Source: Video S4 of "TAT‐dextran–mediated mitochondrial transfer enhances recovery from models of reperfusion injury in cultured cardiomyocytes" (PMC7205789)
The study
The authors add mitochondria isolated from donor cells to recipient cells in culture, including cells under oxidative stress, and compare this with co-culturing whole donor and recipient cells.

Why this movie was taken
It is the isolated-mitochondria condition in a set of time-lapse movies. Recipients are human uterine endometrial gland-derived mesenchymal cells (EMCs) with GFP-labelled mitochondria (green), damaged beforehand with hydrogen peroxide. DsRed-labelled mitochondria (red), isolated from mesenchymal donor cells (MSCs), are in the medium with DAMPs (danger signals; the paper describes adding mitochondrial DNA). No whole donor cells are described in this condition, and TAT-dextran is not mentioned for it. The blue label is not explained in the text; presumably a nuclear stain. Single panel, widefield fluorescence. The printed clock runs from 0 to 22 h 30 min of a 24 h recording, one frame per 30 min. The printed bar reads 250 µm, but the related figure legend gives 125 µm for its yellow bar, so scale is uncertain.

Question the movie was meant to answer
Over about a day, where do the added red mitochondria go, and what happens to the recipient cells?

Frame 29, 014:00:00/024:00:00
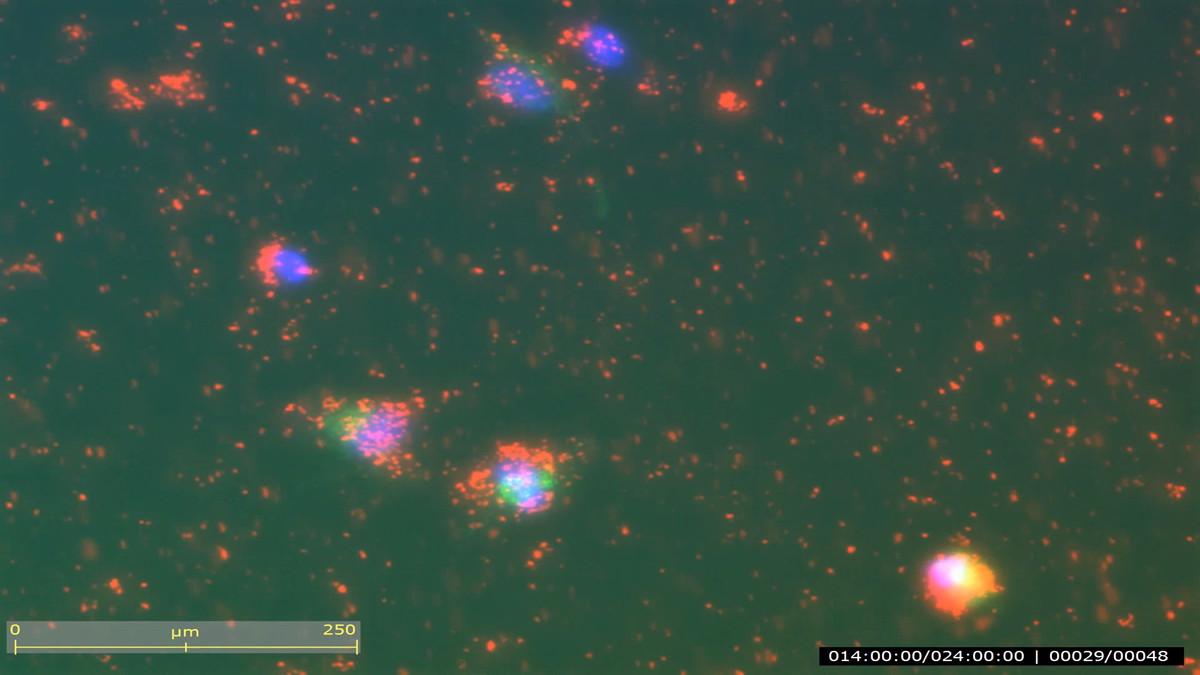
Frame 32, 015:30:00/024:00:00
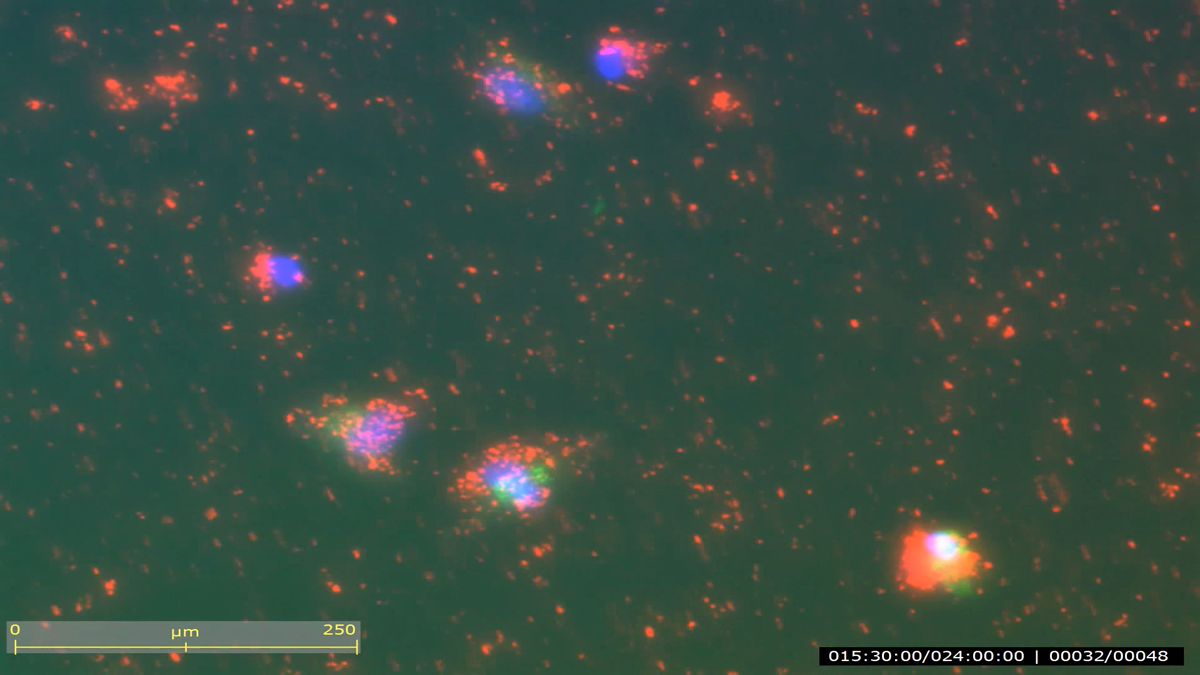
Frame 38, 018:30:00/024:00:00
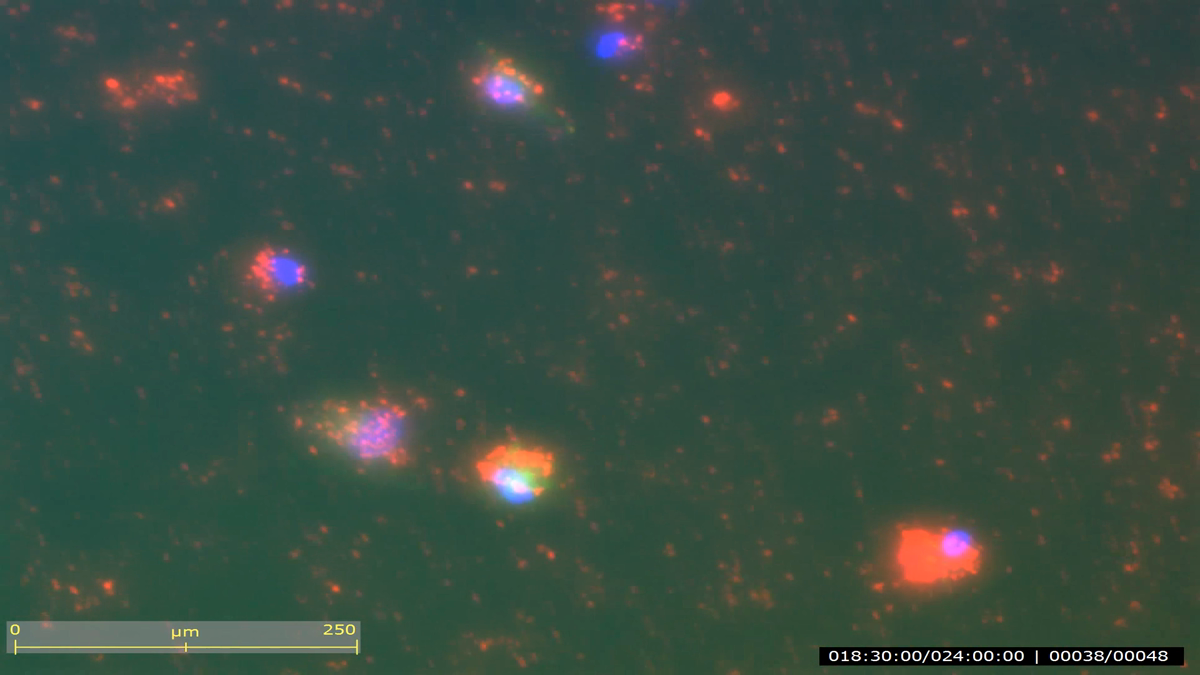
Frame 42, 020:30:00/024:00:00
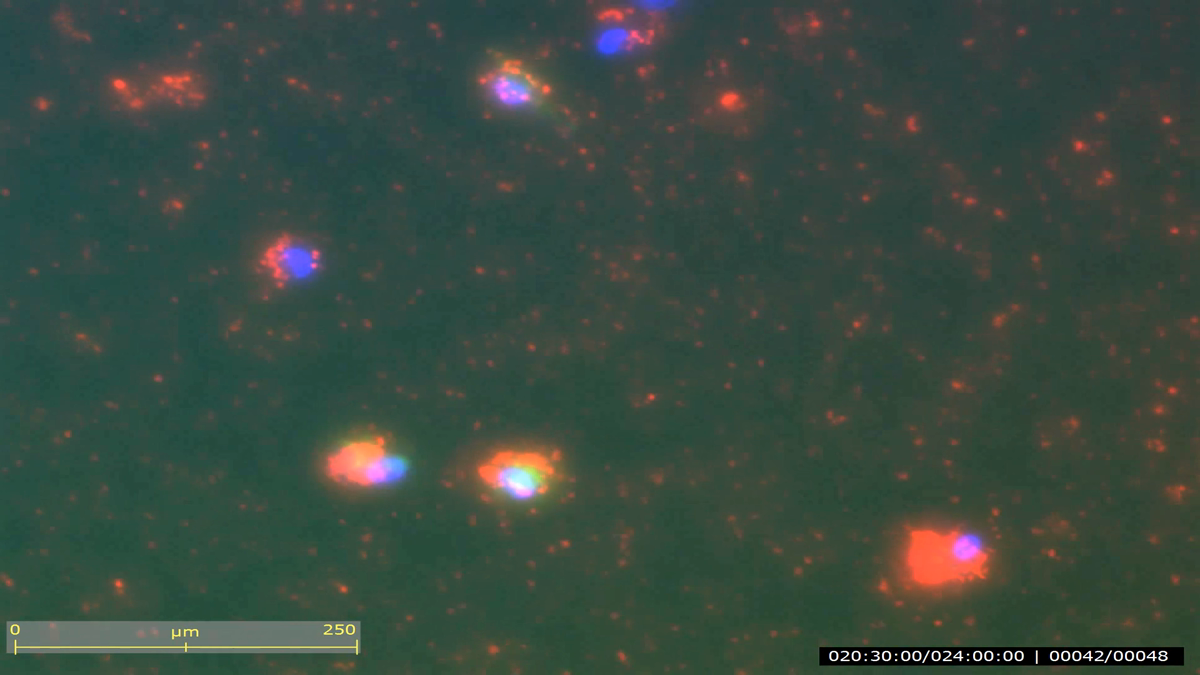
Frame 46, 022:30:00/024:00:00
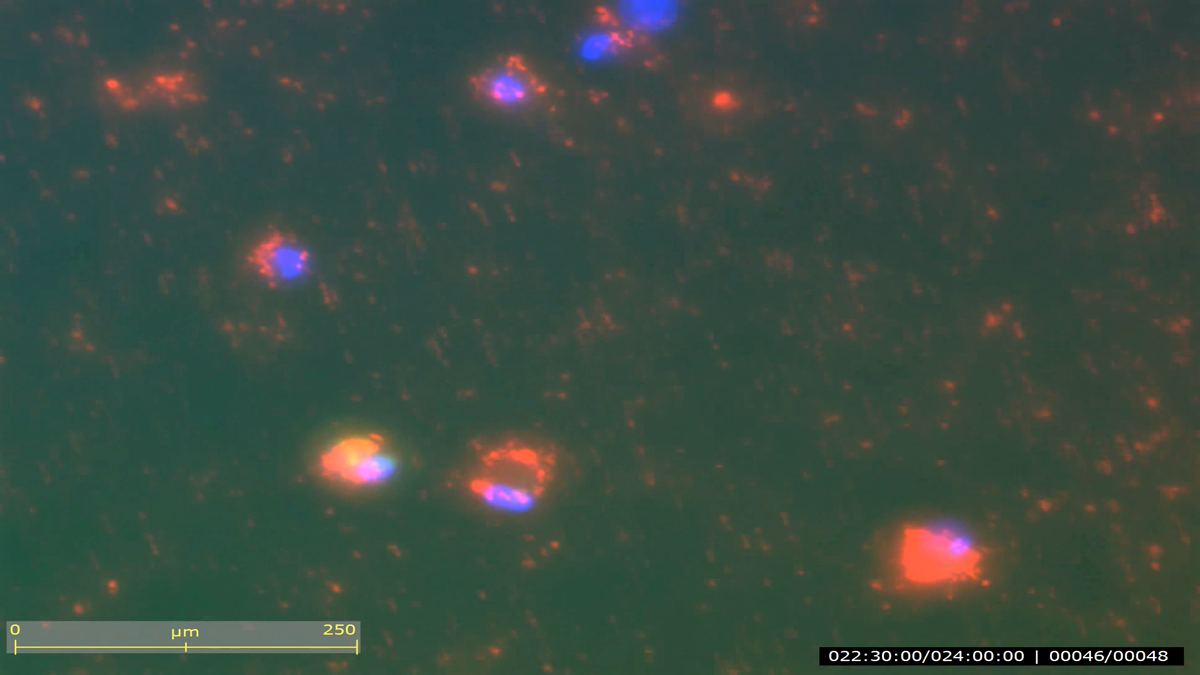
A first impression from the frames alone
Rounding and GFP loss are separate steps, with a similar delay of hours in three cells, while DsRed persists. Seen: the lower-right cell rounds by frame 29 and loses GFP by frame 37. The central cell rounds by frame 35 and loses GFP between frames 43 and 44. The upper GFP-labelled cell's nucleus compacts around frames 35-36 and its GFP is gone by frame 43. The delays are about 3.5-4.5 h, and each loss fits within about one half-hour interval. DsRed in the same cells stays bright. The lower-left cell still has GFP 3 h after rounding, which is not yet outside that delay. Established: GFP is quenched by acid more readily than DsRed, and a matrix protein escapes only if the mitochondrial membranes also open. Inference: recipient mitochondria undergo a late, switch-like permeabilisation or acidification, while donor DsRed sits in a compartment or protein form that resists it. This also argues against extensive fusion of the two pools. Three cells are too few to establish a fixed timer.

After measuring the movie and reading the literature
Dying cells round up, then lose green hours later
In one movie, three of four dying cells that carried a green mitochondrial label rounded up and then abruptly lost the green about four hours later while red mitochondria gathered from the medium stayed behind; the cause is untested, and bursting of the cell is the likeliest.

The untested part comes first. No impermeant dye, pH control or death marker was used and this movie has no phase channel, so what removes the green is inferred.

What is seen is firm. Of four green recipient cells, three round up or compact their nuclei, stay green for hours, then lose it abruptly. Delays are 4.0 h (lower right), 4.5 h (centre) and 3.5 h (upper), each within half an hour; the fourth is still green 3 h after rounding, when the movie ends. The green left over is about what red bleed-through gives in a neighbour without GFP. Losses are staggered while neighbours keep their signal, so focus, bleaching and gain are not responsible. Red persists, although saturation could hide some loss in the lower-right cell.

The interpretation is partly supported. Rounding and green loss are separate steps. A switch inside recipient mitochondria is possible, but I favour late rupture of the cell, at about 70%. In two of three cells the red material rearranges abruptly in the very frame when green is lost, and in the central cell it springs open into a ring. In the lower-right cell nothing visibly changes shape, which counts against rupture, though its red is saturated. Video S3, with phase contrast, gives the best support: two of three green cells followed there blebbed, stayed green for 3.5 and 4 h, then lost green as clear balloons appeared. One of them drains over about 2 h, slower than here, the other had already dimmed beforehand, and the third is still green at 4 h. Mitochondrial membranes must also have opened at or before rupture, unless some GFP was already cytosolic.

A fixed timer is not supported. In S1 and S2, five cells judged by eye take from about 4 to more than 7 h from blebbing to swelling, though that is a surrogate. Whether donor mitochondria matter is untested: one S3 cell with no bright red load shows the sequence, but S3 is not a matched control.

The paper calls these deaths necroptosis-like bursts and prints the first and last states (Figure 4H,I). Neither its text nor Figures 3, S1, S4 and S5 reports the green-loss step or its delay. Late rupture as a separate stage of death is established.

What is left is small: in three corpses, donor red outlasts recipient green. That is weak evidence against wide mixing of the two pools, since DsRed may simply be aggregated. An impermeant DNA dye and a pH clamp would decide the cause.

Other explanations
1. Recipient mitochondrial permeabilisation or acidification as the event itself (first reader), about 17%. For: GFP is quenched by acid more readily than DsRed (established); the lower-right cell loses green without visible shape change. Against: red rearrangement at the step in 2 of 3 S4 cells; ballooning with green loss in 2 S3 cells. Mitochondrial opening earlier, at rounding, remains compatible with lysis.
2. Acidification of the corpse after lysis, or GFP proteolysis, about 8%. Not separable here; it may also explain the slow S3 decline.
3. Imaging artefact (focus, bleaching, gain, display), about 3%. Against: asynchronous, neighbours unchanged.
4. Partial detachment or change of height, about 2%. Against: red and blue remain in place.
Not part of this choice: whether donor mitochondria alter the steps is untested. No matched movie without DsRed mitochondria exists; S3 is a co-culture and only shows that a visible red load is not required in at least 1 cell.

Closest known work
Nearest: PMC8720079 (opened, passages): apoptosis-driven secondary necrosis; pre-loaded dextrans are lost mainly once cells take up SYTOX Blue. Same: late loss of large cargo at lysis. Differs: L929 cells, anti-Fas, GSDME, no mitochondrial labels.
PMC10657445 (opened, passages): NINJ1 regulates plasma-membrane permeabilisation in H2O2-induced and secondary necrosis, downstream of metabolic death. Differs: population SYTOX/LDH assays in MEFs.
PMC5752838 (opened, passages): review of secondary necrosis and of explosion-like rupture in necroptosis.
PMC6994697 (abstract in search only): quantitative-phase dynamics of apoptosis and lytic death.
PMC4190914 (opened, passages): same group, DsRed mitochondria entering EMCs; this death sequence not in the passages read.
Left as new: only that, in 3 cells, ingested donor DsRed outlasts recipient mito-GFP in the corpse. The two-stage death itself is known.

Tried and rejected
Fixed timer: not supported. GFP-loss delays are 3.5, 4.0, 4.5 h (S4) and 3.5, 4.0 h (S3), with two cells unfinished at 3 h and 4 h. By eye, bleb-to-swelling delays in S1 are about 4 and 5.5 h, and in S2 about 5-5.5, 6-7 and more than 7 h. The latter are a surrogate in other conditions, so they weaken the idea without disproving it for S4.
Global dimming, bleaching and focus: rejected.
Structural opening in every S4 cell: rejected; seen at the step in 2 of 3, lasting in 1.
DsRed loss hidden by saturation: rejected in the upper cell, possible in the lower-right cell, whose red sum fell 12%.
Upper-cell track failed in frames 2-12. S3 red traces are near background and contaminated by phase texture. The second S3 cell abuts a red neighbour, so its green used non-red pixels.

